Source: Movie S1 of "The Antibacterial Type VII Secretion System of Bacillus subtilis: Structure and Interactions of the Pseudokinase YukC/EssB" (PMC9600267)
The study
The authors mix B. subtilis strains to test whether the T7SSb and one of its LXG effectors, the toxin YxiD, play a part in competition between cells of the same species. They also study how the components of the system interact and the structure of one of them, YukC.

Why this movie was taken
To follow a mixed culture live, cell by cell, alongside overnight spot assays on agar. Wild-type cells (called "attackers", no fluorescence, dark in phase contrast) were mixed 5:1 with "recipient" cells (green). Recipients lack both yxiD and yxxD, the gene for the matching immunity protein; an inducible GFP cassette replaces them, so green marks recipients. Single panel: phase contrast overlaid with GFP fluorescence, 63x objective, agarose pad of minimal-type medium, 30°C. One frame every 20 min; the printed clock (h:min) runs from 00:00 to 07:20. Clock zero is about 1 h after the strains were mixed. No scale bar is given.

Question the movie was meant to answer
What happens to the green recipient cells over time when they grow among wild-type cells?

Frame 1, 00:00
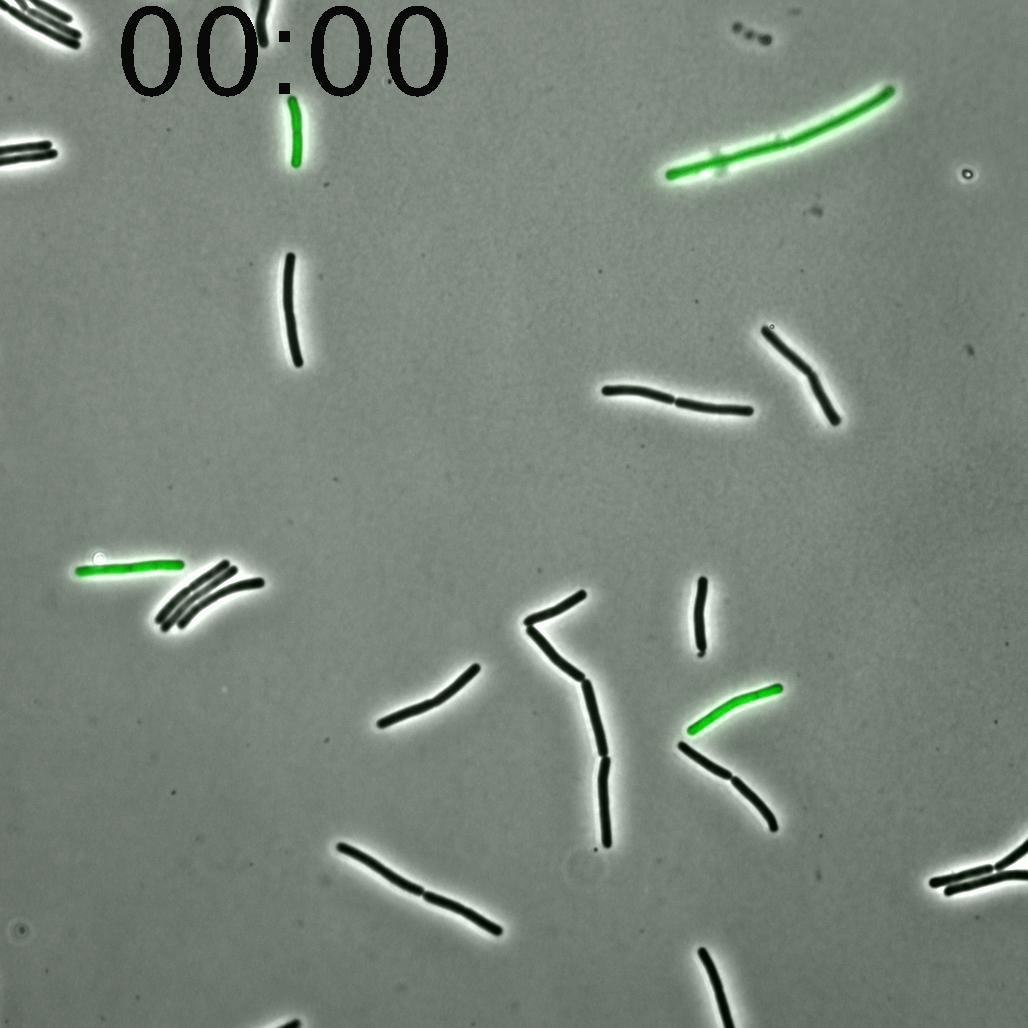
The system is two *Bacillus subtilis* strains sharing a surface, one potentially able to poison the other. Wild-type attackers carry the T7SSb, a membrane-embedded secretion machine that includes YukC, and can make both the LXG toxin YxiD and its immunity protein YxxD. In other Gram-positive bacteria, LXG toxins generally act on touching neighbours. In earlier work, the toxic domain of YxiD behaved as an RNase that YxxD neutralised, so an intoxicated recipient might stop growing and making GFP without bursting. Recipients lack both genes, so any YxiD entering their cytoplasm would meet no YxxD. The movie asks whether they stall, die or keep multiplying.

About an hour after mixing, both strains look intact. Attackers are single rods, end-to-end chains with constrictions where daughters have not fully separated, and small side-by-side bundles, as expected of dividing cells. The four recipients keep GFP along their whole length, which argues against gross membrane rupture. One is much longer than the rest, probably a chain whose septa phase contrast does not resolve, or a filament.

Contact is still rare: two recipients have a pole close to attackers, while the others lie apart. Growth should bring more cells together, so this is a baseline with little opportunity for contact-dependent killing.

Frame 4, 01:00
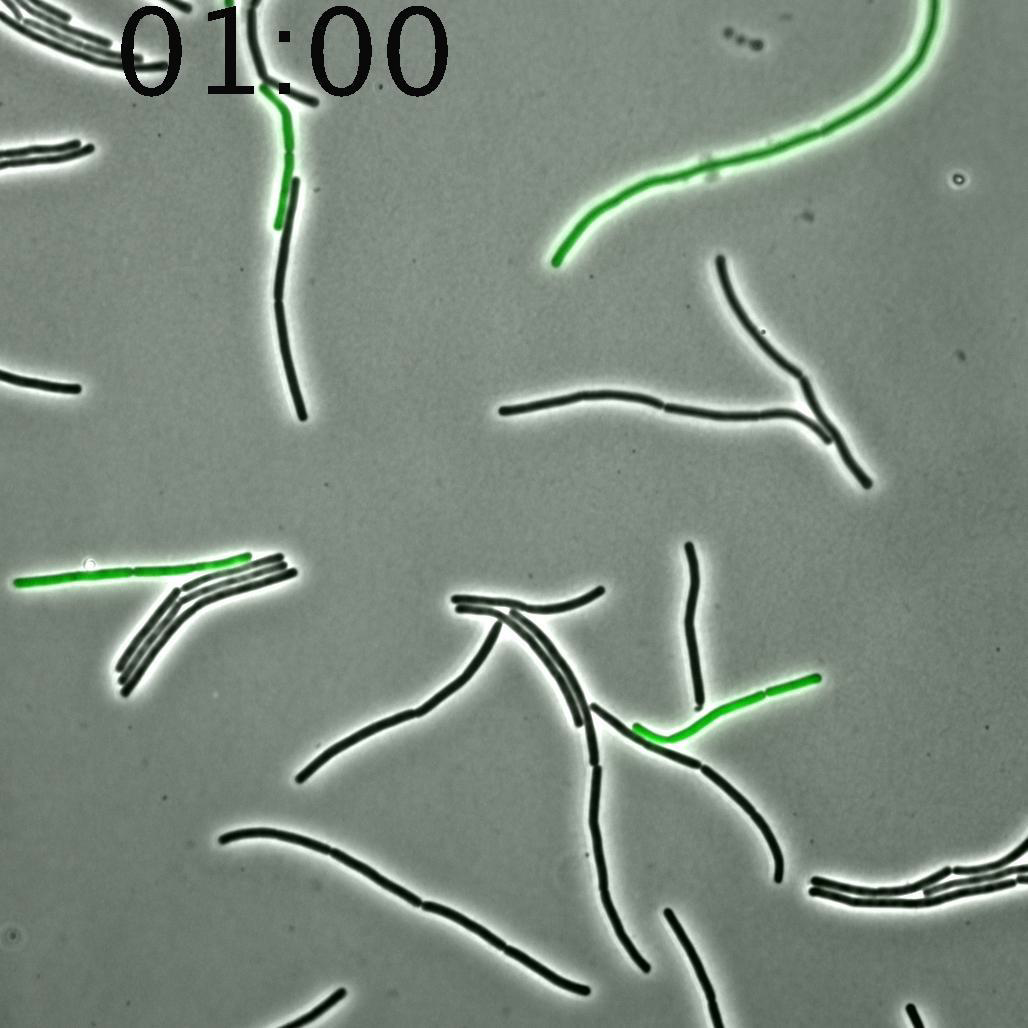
Both strains are growing exponentially, and recipients show no sign yet of being poisoned. Attackers and the three fully visible recipients each roughly double in length over the hour, as their cylindrical walls elongate at similar rates. Division continues too: a gap opens by 00:40 between daughters of the recipient in the close-up, and the left recipient now shows a mid-length division site.

This growth creates the missing contacts. Elongating chains push their poles into neighbours; some attacker links break, and the daughters slide side by side. One recipient now lies along an attacker chain, another runs beside an attacker bundle, and a third touches attackers at both ends. All three keep elongating.

Contact alone is therefore not quickly growth-arresting. Attackers may not yet be secreting YxiD: in other work, the secretion genes depend on the regulator DegU, and LXG toxins are made mostly as growth slows. Delivery could also be too low or the effect delayed.

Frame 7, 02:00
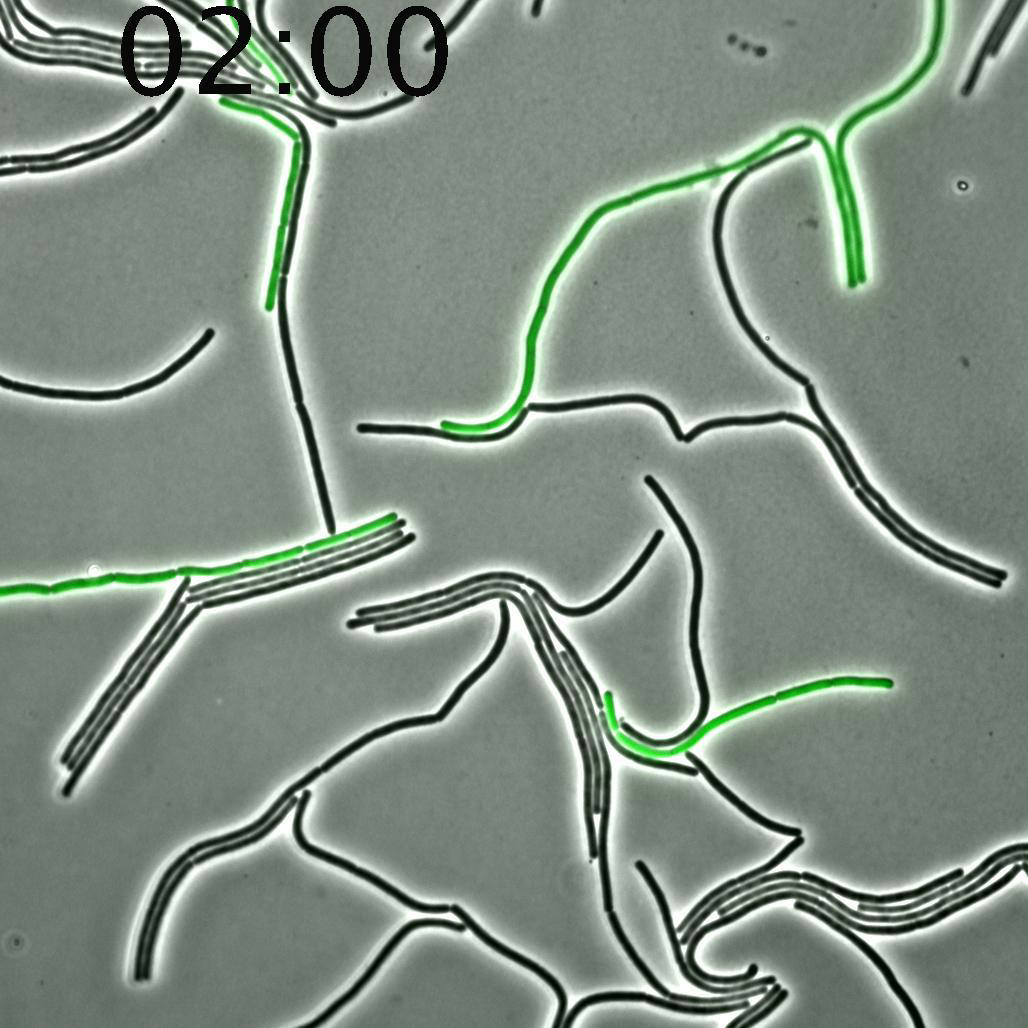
Both strains are still growing fast, and their growth is now folding separate chains into shared bundles. The longest recipient kinks at one point by 01:20, then folds there into two parallel arms, each with its own pole. A cell-cell junction evidently gave way under compression, so this recipient was a chain rather than a single filament. Attacker chains buckle the same way, probably because junctions are weaker hinges than rod walls.

The chain's other pole meets an attacker by 01:40, then bends and slides along it, turning end contact into side contact. The recipient beside the attacker bundle nearly doubles its traceable portion, with another division gap, despite an hour of contact.

The curled recipient lengthens by only about two-thirds, and the shortfall is greatest at the pole that touched attackers first. Its terminal rod hardly elongates from 01:20, while the rest of the chain gains more than a third. Local intoxication would look like this, but so would growth checked by confinement, and one rod cannot separate them.

All visible recipients keep GFP and none lyses. Lack of contact therefore explains their survival less well; low YxiD production, inefficient delivery or a delayed effect remain possible.

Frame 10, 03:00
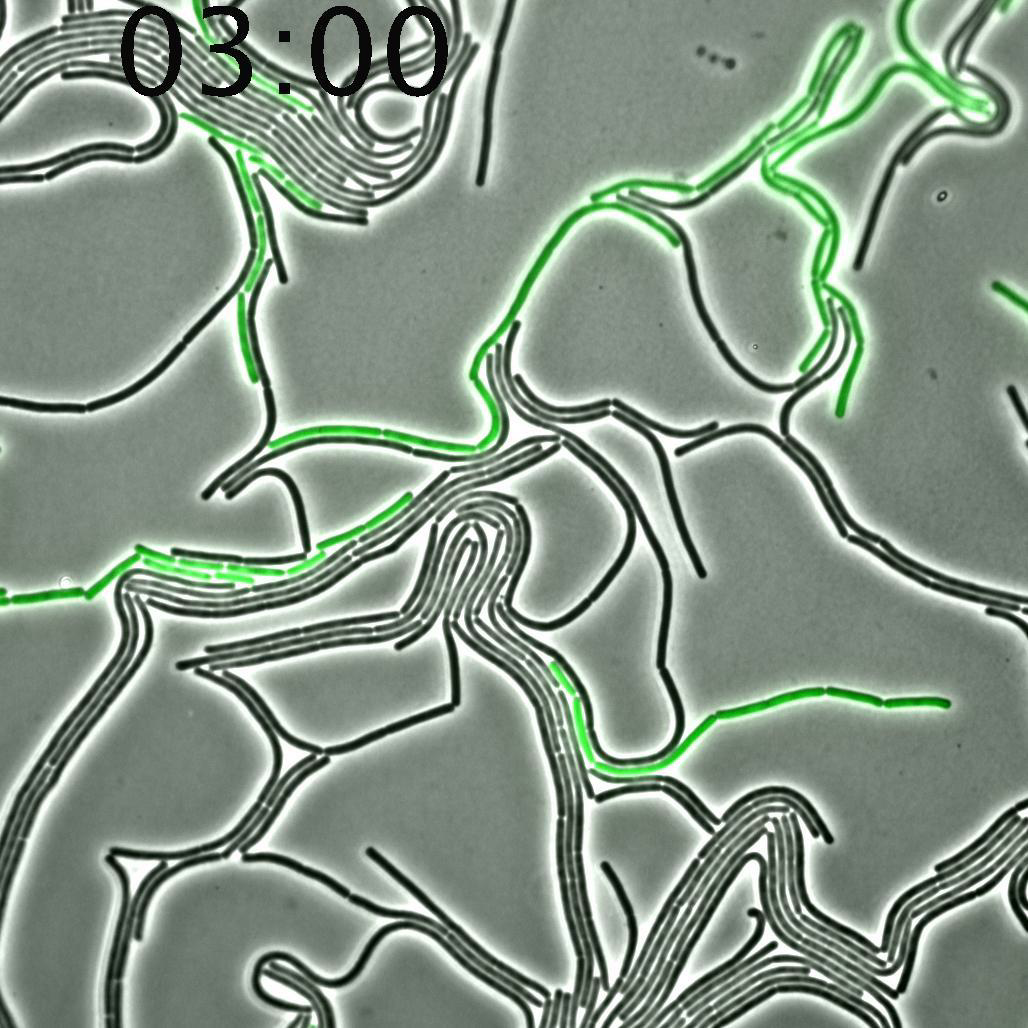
Most recipients are still growing and dividing while chain breakage packs them among attackers. The long recipient chain kinks at a junction by 02:40 and has parted there by 03:00. Its two new ends slide past each other, with attacker poles lodged between them. Its paired arms grow unequally past one another, then buckle into a zigzag, and attacker poles wedge between their tips. The recipient on the attacker bundle also breaks, and its daughters overlap in short parallel rows. Growing chains pinned at both ends probably load their weakest junctions until these give way.

The curled recipient lengthens by only about half, and its growth is uneven. The terminal rod, now squeezed between an attacker bundle and an attacker chain, gains no measurable length over the hour, while the rest of the lineage grows by about half. The attackers pressed against that rod keep lengthening, so arrest is local to this recipient rod. That fits toxin delivery by contact, although confinement or chance cannot be excluded.

GFP does not visibly fade, even in the stalled rod, but stable GFP could persist after synthesis stops. Two hours of contact has produced no visible lysis, and other touched recipients still elongate, so any poisoning is patchy.

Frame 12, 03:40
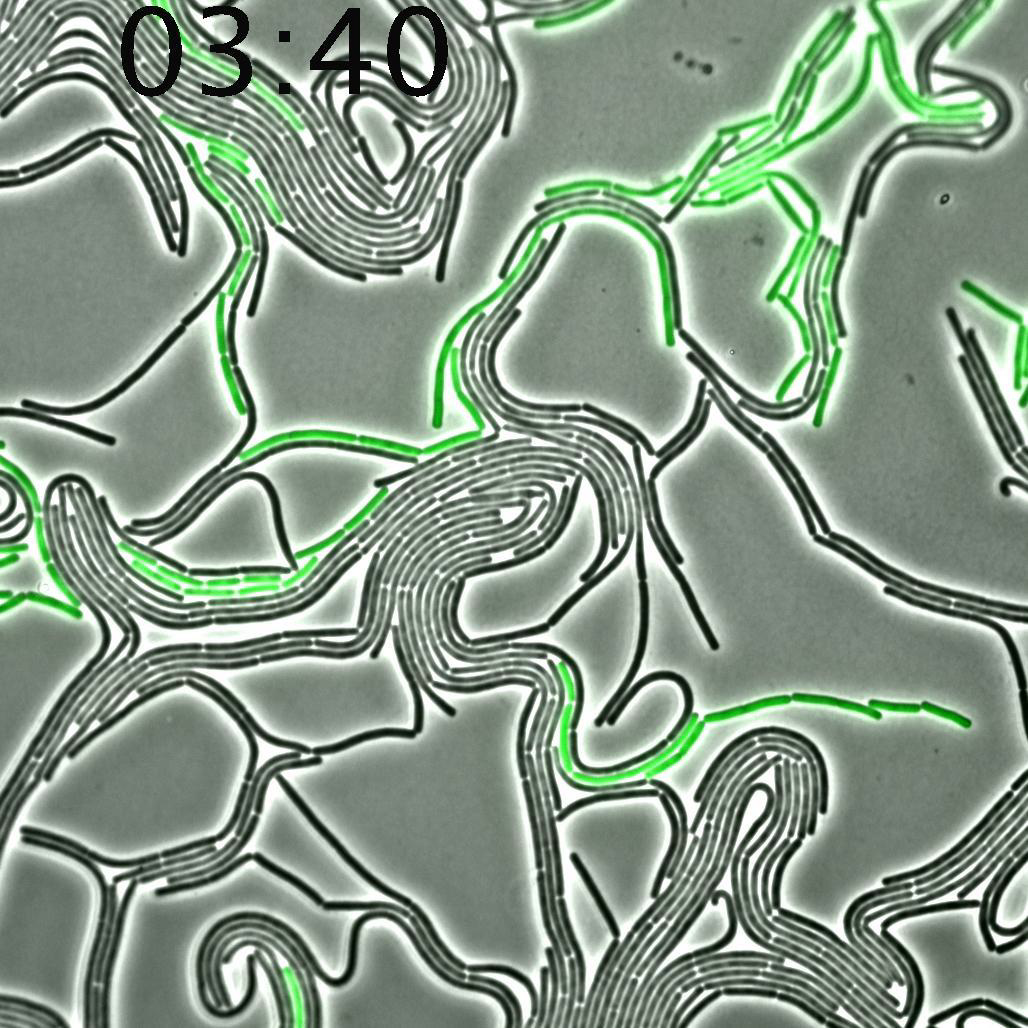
Most recipients continue to lengthen while their chains break into shorter pieces, but those held longest between attackers are beginning to stall. The long recipient between two attacker bundles, already bent tightly at 03:00, parts at the bend by 03:20; its daughters slide side by side by 03:40. A second recipient breaks where it leaves the attackers, and its pieces increasingly overlap. Its traceable length still rises by roughly a quarter in 40 minutes, but its terminal rod between attackers has not lengthened, and from 03:20 the rod behind it hardly gains either. The zigzag chain splays open into short rods at its corners, where growth probably overloads junctions whose septal wall is already being cut by hydrolases.

Attackers grow too, thickening their hairpin into a many-row whorl, while another folding bundle pushes between two recipient groups. Recipients therefore gain attackers along their sides, and some are flanked on both, yet keep GFP. Breakage is not evidence of poisoning, since attacker chains fragment as well. Stable GFP could outlast an RNase's effect, so elongation is the better test: free or newly touched recipients pass it, while the longest-flanked rods do not. No recipient lyses.

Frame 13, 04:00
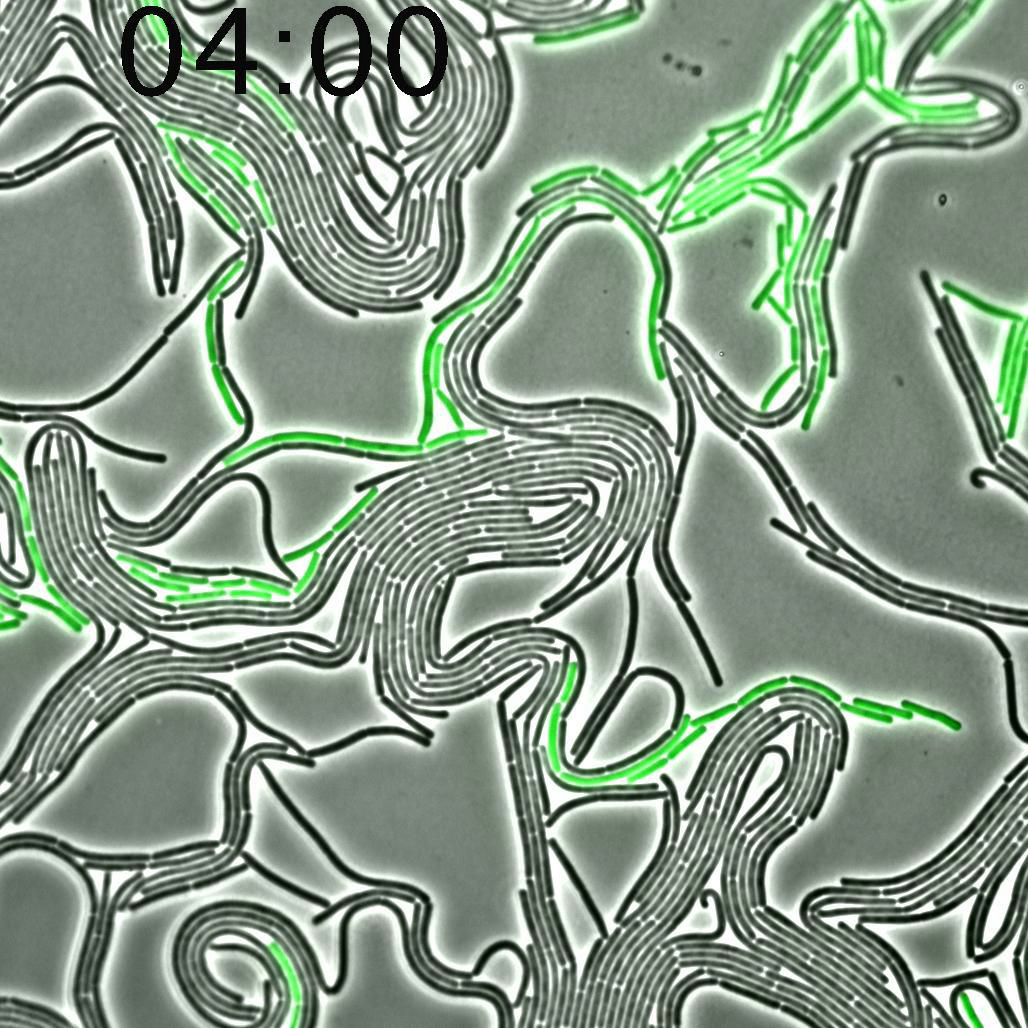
Recipient growth is splitting into two patterns: rods in open space keep elongating, while some flanked by attackers have nearly stopped. The expanding attacker hairpin reaches a lineage that had mostly lain free and bends it into an arch, putting attackers side-on against it. The long segments show division gaps, and the chain parts just beyond the arch, where freed rods slide into overlapping rows. Overlap and bending absorb the growth, so the tip barely advances.

At this lineage's other end, the terminal rod enclosed by attackers is still at its earlier length, and the neighbouring rod is also nearly static. The recipient chain hanging below the upper-left bundles, lined by attackers along its side, lengthens by only about 3% in 20 minutes, although the attacker bundles above it keep widening. Local arrest of touched recipients would explain this, and so might confinement; their stable GFP says only that their membranes still hold.

Attackers fragment as recipients do: the paired chains kinked at 03:40 part near that bend, leaving splayed free poles. This supports mechanical overload of weak junctions in both strains. No visible recipient lyses or loses GFP, and newly touched rods have had at most 20 minutes of contact.

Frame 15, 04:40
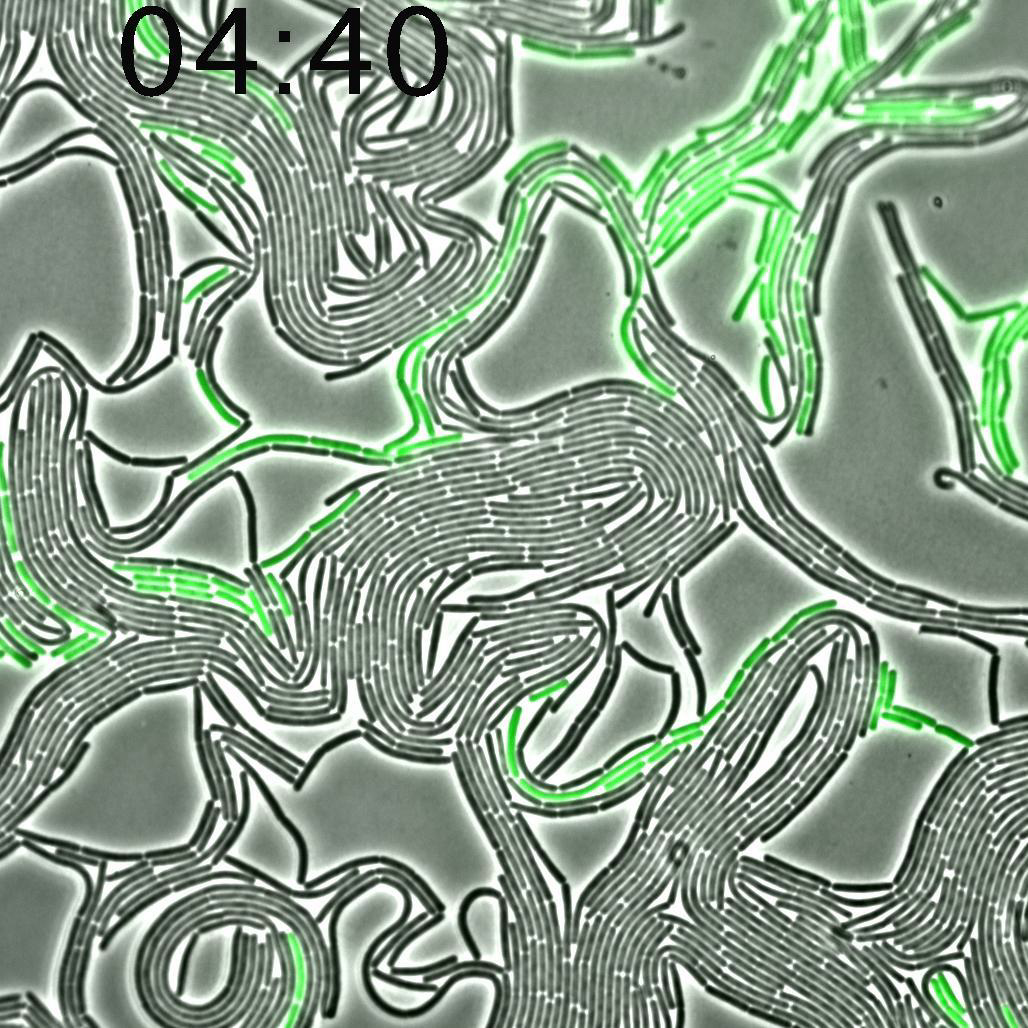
The first recipients now lyse, while the rest of the mixed population keeps growing and attacker bundles press into one another. In the slit between the upper-left attacker bundles, a GFP-bearing rod present at 04:00 is replaced at 04:20 by a pale, GFP-free rod in the same place, and this is gone by 04:40. Losing GFP and phase density together, with the outline briefly left, is what a cell looks like when its envelope opens and its cytoplasm escapes. Another recipient in that slit disappears by 04:40, leaving a faint pale patch. The middle rod of the chain hanging below also vanishes, and dark attackers then occupy its place; this one left no ghost.

Before these losses the hanging chain had stopped lengthening: its remaining rods gained nothing measurable between 03:40 and 04:20. Arrest followed by lysis therefore fits better than displacement. An RNase should not itself burst a cell; autolysins acting on a stalled cell could.

Elsewhere, attackers add rows to the central whorl, and the bundle beside it buckles into a deep fold. The arched recipient chain breaks just past the apex by 04:20, leaving short rods across its tail. Dense recipient groups in open space keep thickening, so loss is confined to rods surrounded by attackers.

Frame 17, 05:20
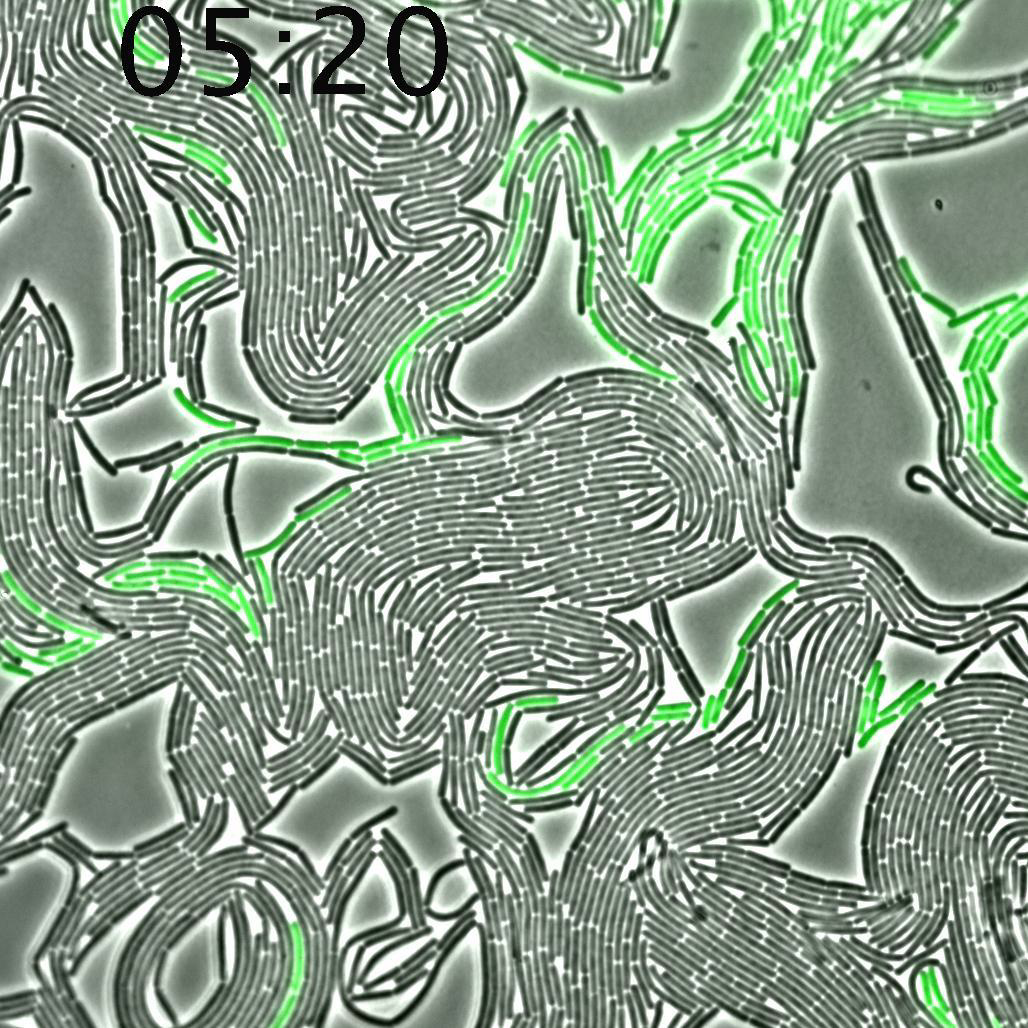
Recipient expansion stalls here, while attackers go on filling the gaps inside their own bundles. The field's GFP-bearing area does not rise between 04:40 and 05:20, although it grew by about a third in the hour before; attackers gain about a tenth. Some recipients still divide, so losses and arrests elsewhere must offset them.

Lysis continues in the slit between the upper-left attacker bundles. A recipient rod bearing GFP at 04:40 is a pale, GFP-free ghost in the same place at 05:00, paler still and squeezed by attackers at 05:20. Its neighbour in line keeps GFP. The two surviving rods of the hanging chain below gain only 2-3% in 40 minutes, so attacker-flanked recipients can be arrested long before they burst, if they burst at all.

Attacker growth is turning into compression. The central whorl and the neighbouring folds merge, and the hairpin beside the recipient chain closes up. Darker rods overlying others in the densest areas suggest that some cells are being forced out of the single layer.

Recipients flanking the hairpin kink and part by 05:00, and the terminal group folds from a line into a V of paired short rods, so these have not all stopped. If growth is slowing, YxiD production may be rising, which would fit the timing.

